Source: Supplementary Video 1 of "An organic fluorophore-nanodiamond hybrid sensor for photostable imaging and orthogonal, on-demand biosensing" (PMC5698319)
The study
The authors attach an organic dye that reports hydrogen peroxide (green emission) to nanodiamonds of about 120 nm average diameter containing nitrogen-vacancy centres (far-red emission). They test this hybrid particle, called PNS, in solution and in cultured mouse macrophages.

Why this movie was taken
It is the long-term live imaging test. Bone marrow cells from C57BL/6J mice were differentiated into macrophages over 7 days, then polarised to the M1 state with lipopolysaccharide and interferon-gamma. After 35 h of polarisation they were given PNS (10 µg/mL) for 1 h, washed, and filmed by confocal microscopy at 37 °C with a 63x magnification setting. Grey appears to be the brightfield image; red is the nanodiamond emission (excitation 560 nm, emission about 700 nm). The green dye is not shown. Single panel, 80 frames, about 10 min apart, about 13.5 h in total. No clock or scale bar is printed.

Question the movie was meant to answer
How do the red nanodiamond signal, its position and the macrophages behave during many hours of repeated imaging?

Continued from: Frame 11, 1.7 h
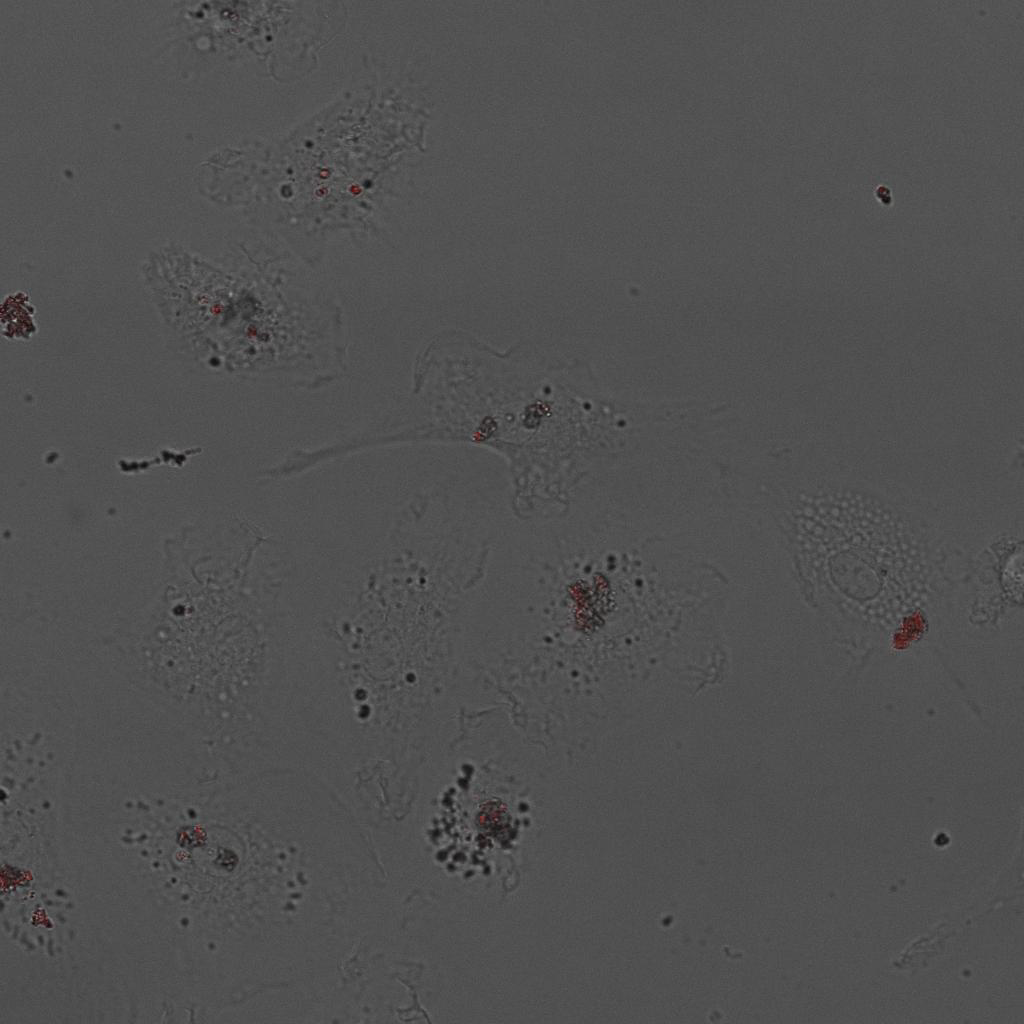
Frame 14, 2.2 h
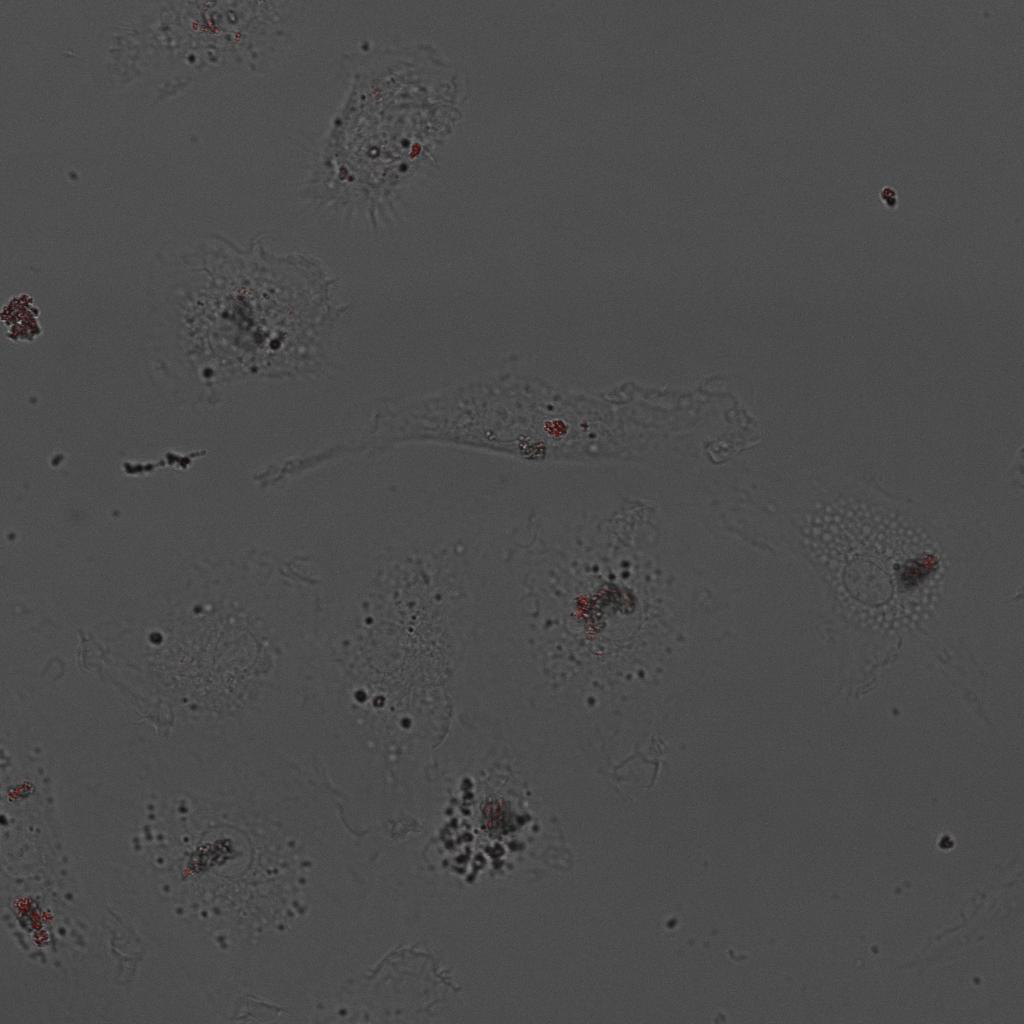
The macrophages are drawing cargo together near their nuclei, probably by dynein pulling vesicles inward along microtubules. The vacuolated cell's aggregate swings in from the margin to lie beside the nucleus, moving furthest in the last ten minutes, and only its outer end still emits. In the lower-left cell, two separate bodies join into one dark mass against the nucleus with little emission. The central cell's aggregate nearly stops emitting, then recovers while curving around the nucleus. Fusion cannot be told from clustering.

The long cell's two bodies swap again: the one farther from the tail now emits strongly while its partner dims, supporting opposite shifts through focus.

The uppermost fully visible cell contracts its side lobe and shifts its body away from its neighbour, leaving retraction fibres behind, so it now shows some directed movement. The long cell withdraws its lobe and sheet, then extends a broad front toward the vacuolated cell.

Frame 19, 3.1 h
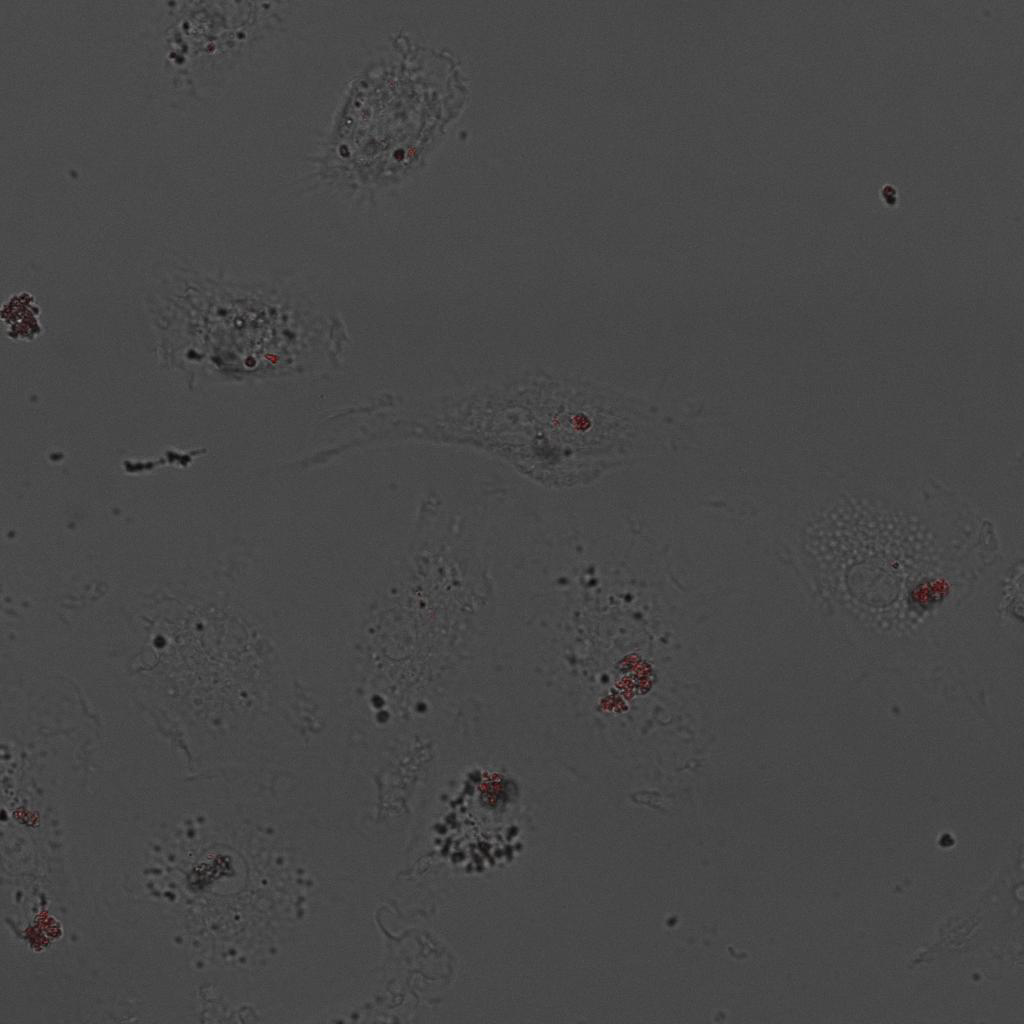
The macrophages are carrying their aggregates as mobile cargo, probably by dynein and kinesin pulling vesicles along microtubules while the cell body shifts around them. In the central cell the aggregate travels steadily away from the long cell over most of the interval. It leaves many small dark granules behind, and nearly all of it now emits. The granular cell's aggregate sits at one side of its non-emitting bodies, which cluster mainly on the other side.

In the long cell, the two bodies come together, then separate. The compact, brighter one loses nearly all its emission at 2.9 h and regains it by 3.1 h. Their separation suggests temporary contact rather than complete fusion, and the recovery again points to focus.

The uppermost fully visible cell first stretches toward its neighbour, then moves back and rounds up, so its earlier directed movement did not persist. The neighbour's diffuse dark aggregate starts to resolve into separate compact bodies. The vacuolated cell remains full of vesicles yet extends ruffles toward a macrophage newly entering beside it, so vacuolation has not stopped protrusion. The large cell-free cluster emits at a little under half of its starting level, with only a small loss since the first hour.

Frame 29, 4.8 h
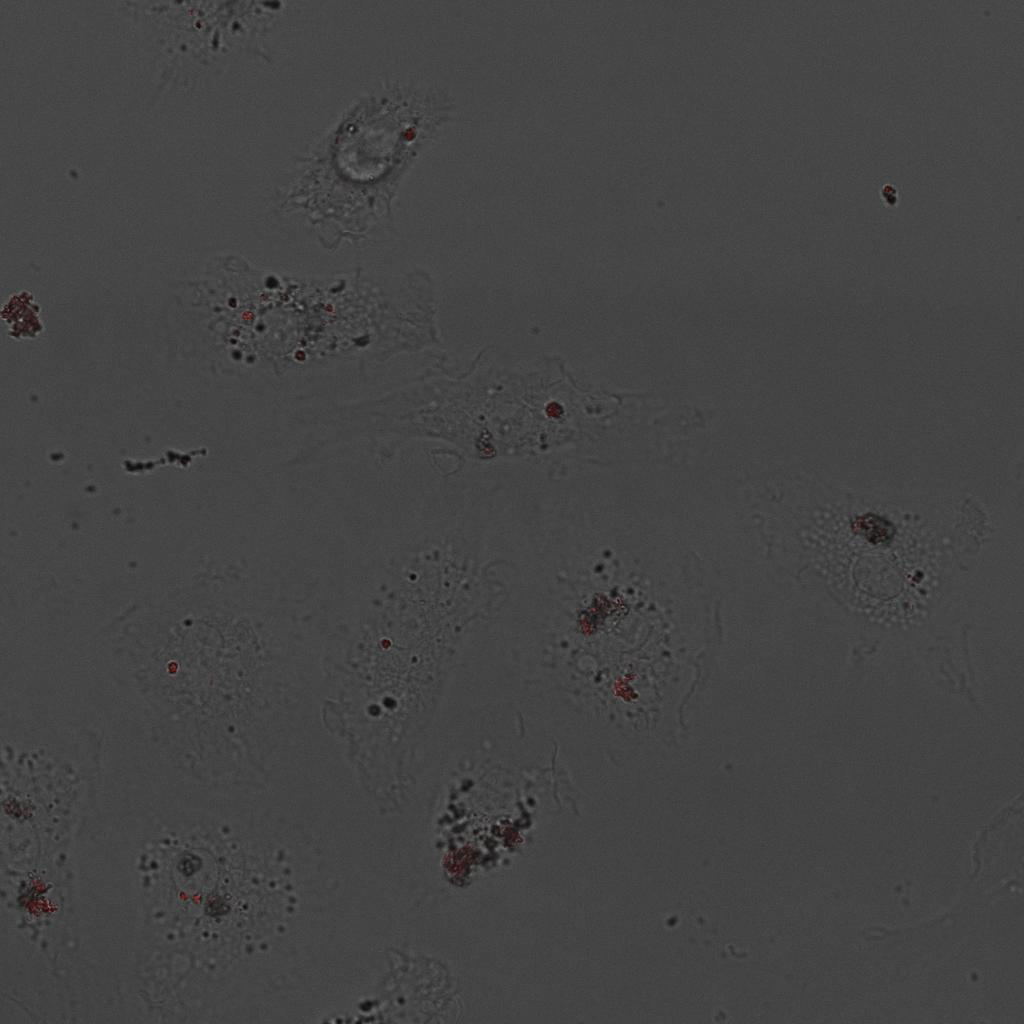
The macrophages are dividing and relocating their internal cargo, probably because motors pull separate vesicles in different directions along microtubules. In the central cell, the aggregate first stretches into a column beside the nucleus, then splits into two emitting groups, briefly leaving a nearly non-emitting piece between them. The lower-left cell's joined mass also separates into two bodies. The vacuolated cell's aggregate travels around its nucleus and, from 4.1–4.6 h, smaller bodies appear around it, some of them emitting. In the uppermost cell's neighbour a diffuse mass becomes many separate bodies. All four favour loosely clustered vesicles over one fused compartment.

The granular cell gains a second bright cluster, which appears near the thin ruffled cell below it, reaches the granular cell's edge, then joins its cargo. This could be transfer from that neighbour or capture of loose material, so cellular load can still change hours after washing. At lower right, the dark body that had stayed put shifts toward the edge macrophage at 4.3 h, emits again as it moves, and is gone ten minutes later. This strengthens but does not prove capture, and it shows that the nanodiamonds had been out of focus rather than bleached.

The large cell-free cluster also regains about a third of its emission over the interval, which focus explains and bleaching does not.

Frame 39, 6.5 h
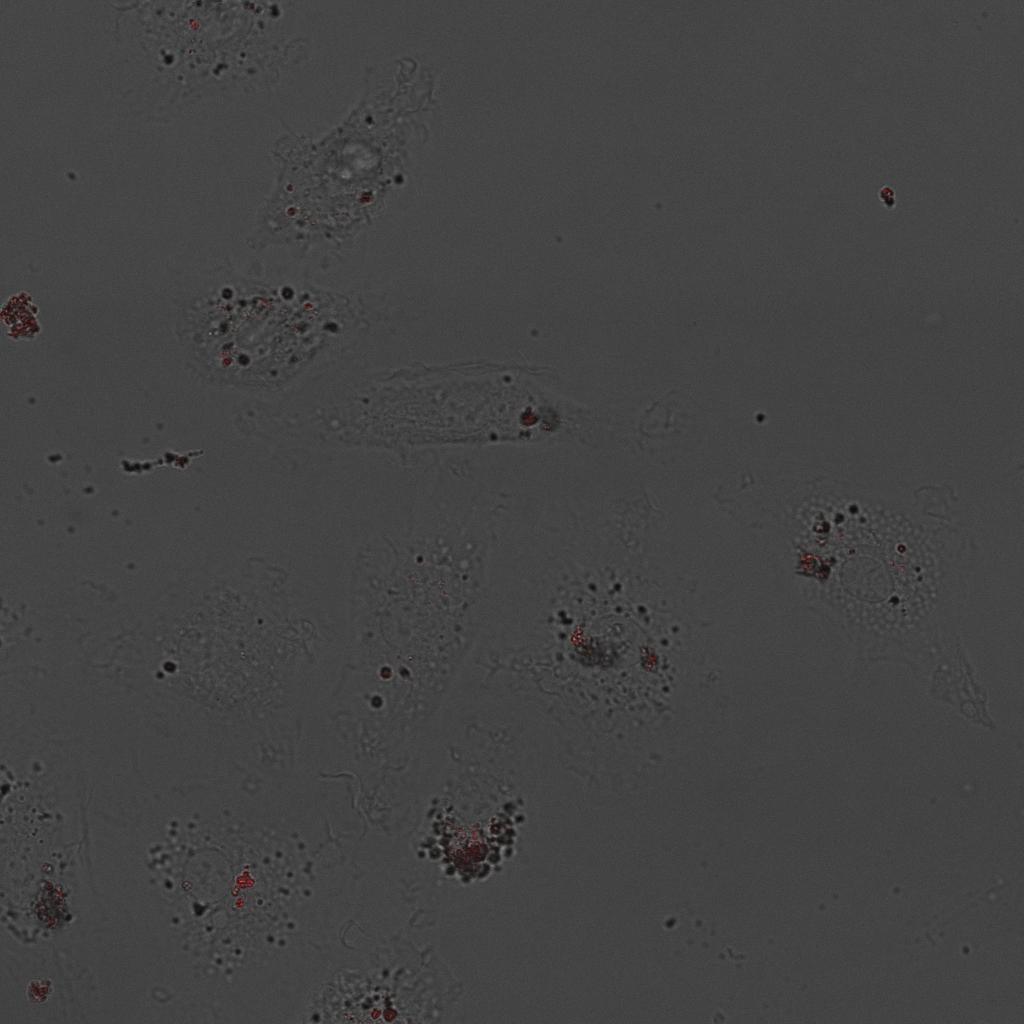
The macrophages are splitting some cargo clusters and holding others together, probably as dynein and kinesin pull on loosely tethered vesicles. The vacuolated cell's cargo scatters further: its large aggregate emits at 5.0 h, is mostly dark at 5.6–6.0 h while the smaller bodies around it emit, then brightens again by 6.3 h. In the long cell the two bodies meet early and stay in contact for over an hour, longer than before, yet only one now emits strongly, so fusion remains unproven.

In the central cell both emitting groups shift the same way around the nucleus, perhaps because nucleus and surrounding vesicles turn together. The granular cell gathers its cargo into one emitting mass cupped by dark vesicles. Next to the lower-left cell's nucleus a compact cluster brightens strongly, probably existing load entering focus.

An emitting cluster appears just below that cell and travels toward the field edge within an hour, so a thin neighbour may be carrying it. Release from the lower-left cell is possible but was not seen.

The uppermost fully visible cell rounds up and respreads, so it remains motile. The large cell-free cluster climbs to about 70% of its starting emission, so its early loss was largely reversible.

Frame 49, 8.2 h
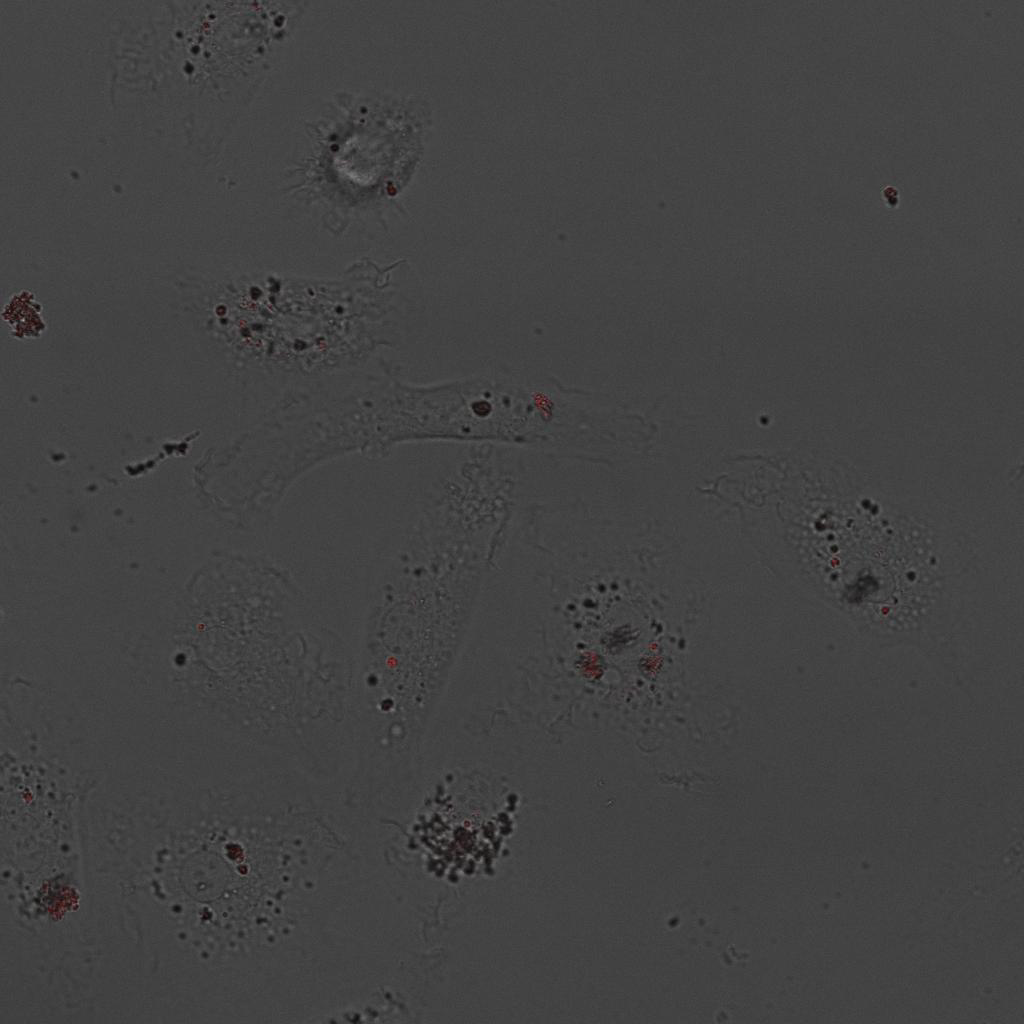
The macrophages are still gathering and separating their nanodiamond cargo, probably as opposing microtubule motors pull on loosely tethered vesicles. In the central cell the two groups draw into one arc around the nucleus by 7.0 h, break apart, partly regather, then settle as three clumps, the middle one nearly non-emitting. The long cell's two bodies change sides while in contact, then move clearly apart. At 7.0–7.2 h the granular one juts past the concave margin, then returns.

In the vacuolated cell one large aggregate moves around the nucleus and loses its emission by 7.3 h, staying visible but dark. The granular cell's emitting area shrinks to about a tenth while its dark vesicles remain. The large cell-free cluster dims far less, so defocus or vesicle rearrangement is likelier than bleaching.

The long cell's tail tip touches the substrate chain at 7.0 h. The chain emits there and then pivots by about 20°, so it contains nanodiamonds and was probably tugged.

The roaming cluster comes up beside the left-edge macrophage's aggregate by 6.8 h and disappears by 7.0 h. Capture is plausible, but the aggregate does not visibly enlarge.

The long cell stretches into an arch with a smooth concave edge, suggesting contractile tension between adhesions. The uppermost fully visible cell respreads, then rounds up again on retraction fibres.

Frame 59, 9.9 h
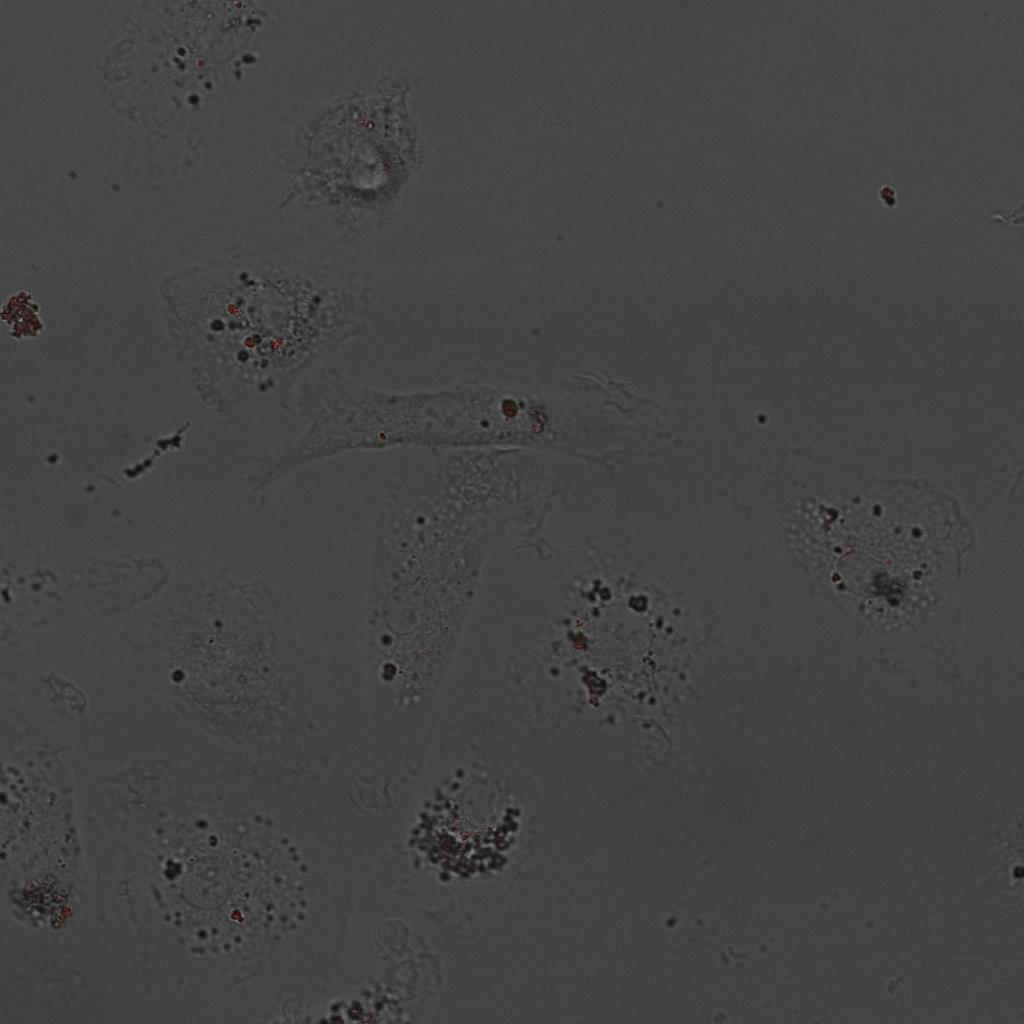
The macrophages are reshuffling cargo around their nuclei, probably as microtubule motors pull on loosely tethered vesicles. In the long cell, the round and granular bodies pass each other, touch again by 9.1 h, then swap back. Both keep their distinct forms, again arguing against fusion. In the lower-left cell, the main body swings from one face of the nucleus to the opposite one over most of the interval, becoming solidly dark as its emission fades.

The vacuolated cell's large aggregate regains emission at 8.4–8.5 h and then loses it, supporting the earlier reading of defocus. In the central cell, emission shifts among the clumps and fades late, while neighbouring dark granules gather into larger bodies and their total area grows by about a fifth.

Emission over the field falls to about a third by 9.9 h, yet the large cell-free cluster loses only about a tenth. The loss is therefore mainly inside cells, so cargo rising out of the plane, compacting or dispersing explains it better than bleaching. The movie cannot separate these.

The vacuolated cell withdraws its process toward the long cell and builds a lamella opposite. The uppermost cell's neighbour also spreads broadly, so motility persists. A dark body reappears within the lower-right edge macrophage, possibly the one suspected captured.

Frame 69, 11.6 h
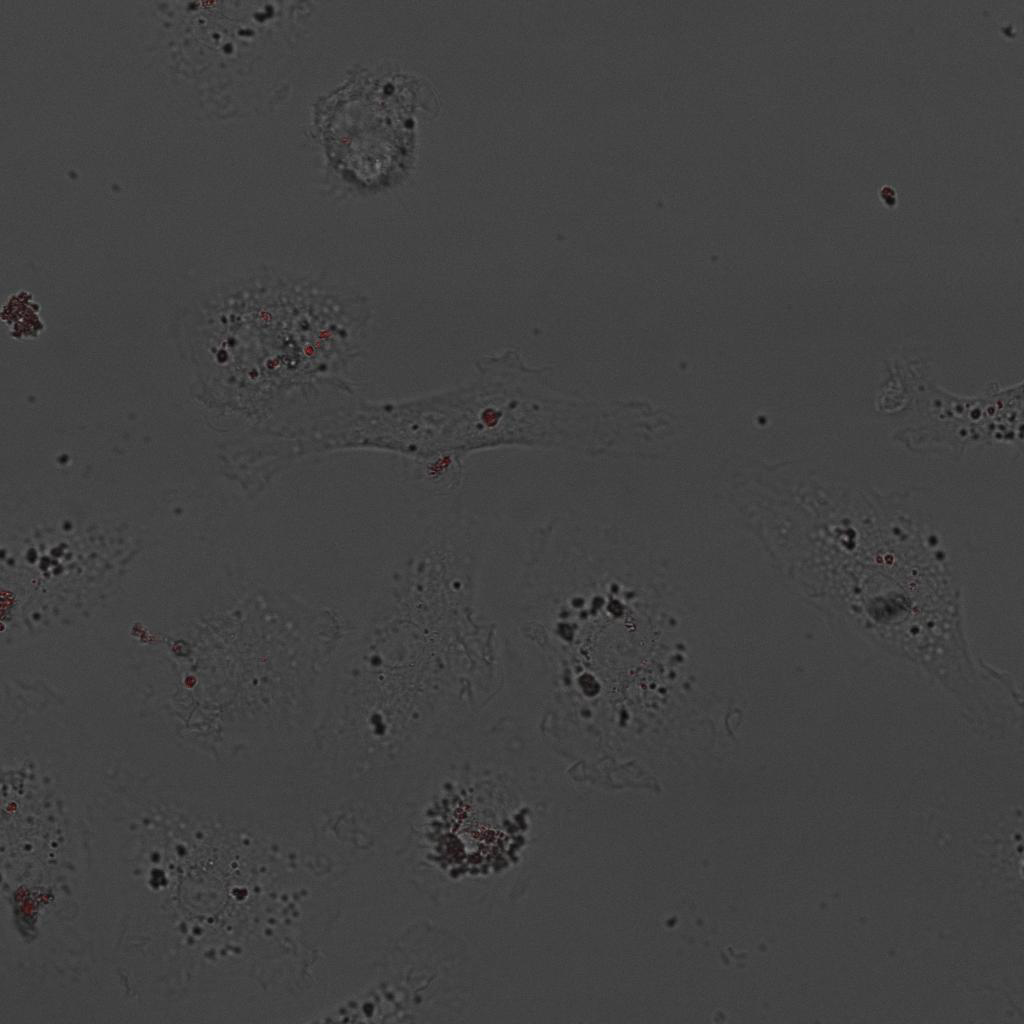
The left-hand macrophage is gathering material from the substrate more than ten hours after the wash, probably by snagging it with its thin margin and pulling it back with actomyosin. The nanodiamond-bearing chain stays put until 10.9 h, is dragged toward this cell and emits by 11.1 h, and reaches its edge by 11.3 h. Emitting clusters trail there at 11.6 h. Contact is clear, but engulfment is not.

In the long cell, the round and granular bodies swap sides twice more, then part. The granular one sits at the concave margin from about 10.9 h and now emits inside a small bulge beyond it. This could precede expulsion or be a local protrusion; release is not seen.

Another loaded macrophage enters at the left edge by about 10.3–10.6 h, between the large free cluster and the earlier left-edge cell, and brings its own emitting aggregate. The vacuolated cell's aggregate brightens partly at 10.3–10.6 h, then dims, again fitting defocus, while the cell elongates. The central cell keeps compact dark bodies around its nucleus with only faint emission. The uppermost cell rounds up strongly, then begins to flatten, so it has probably survived.

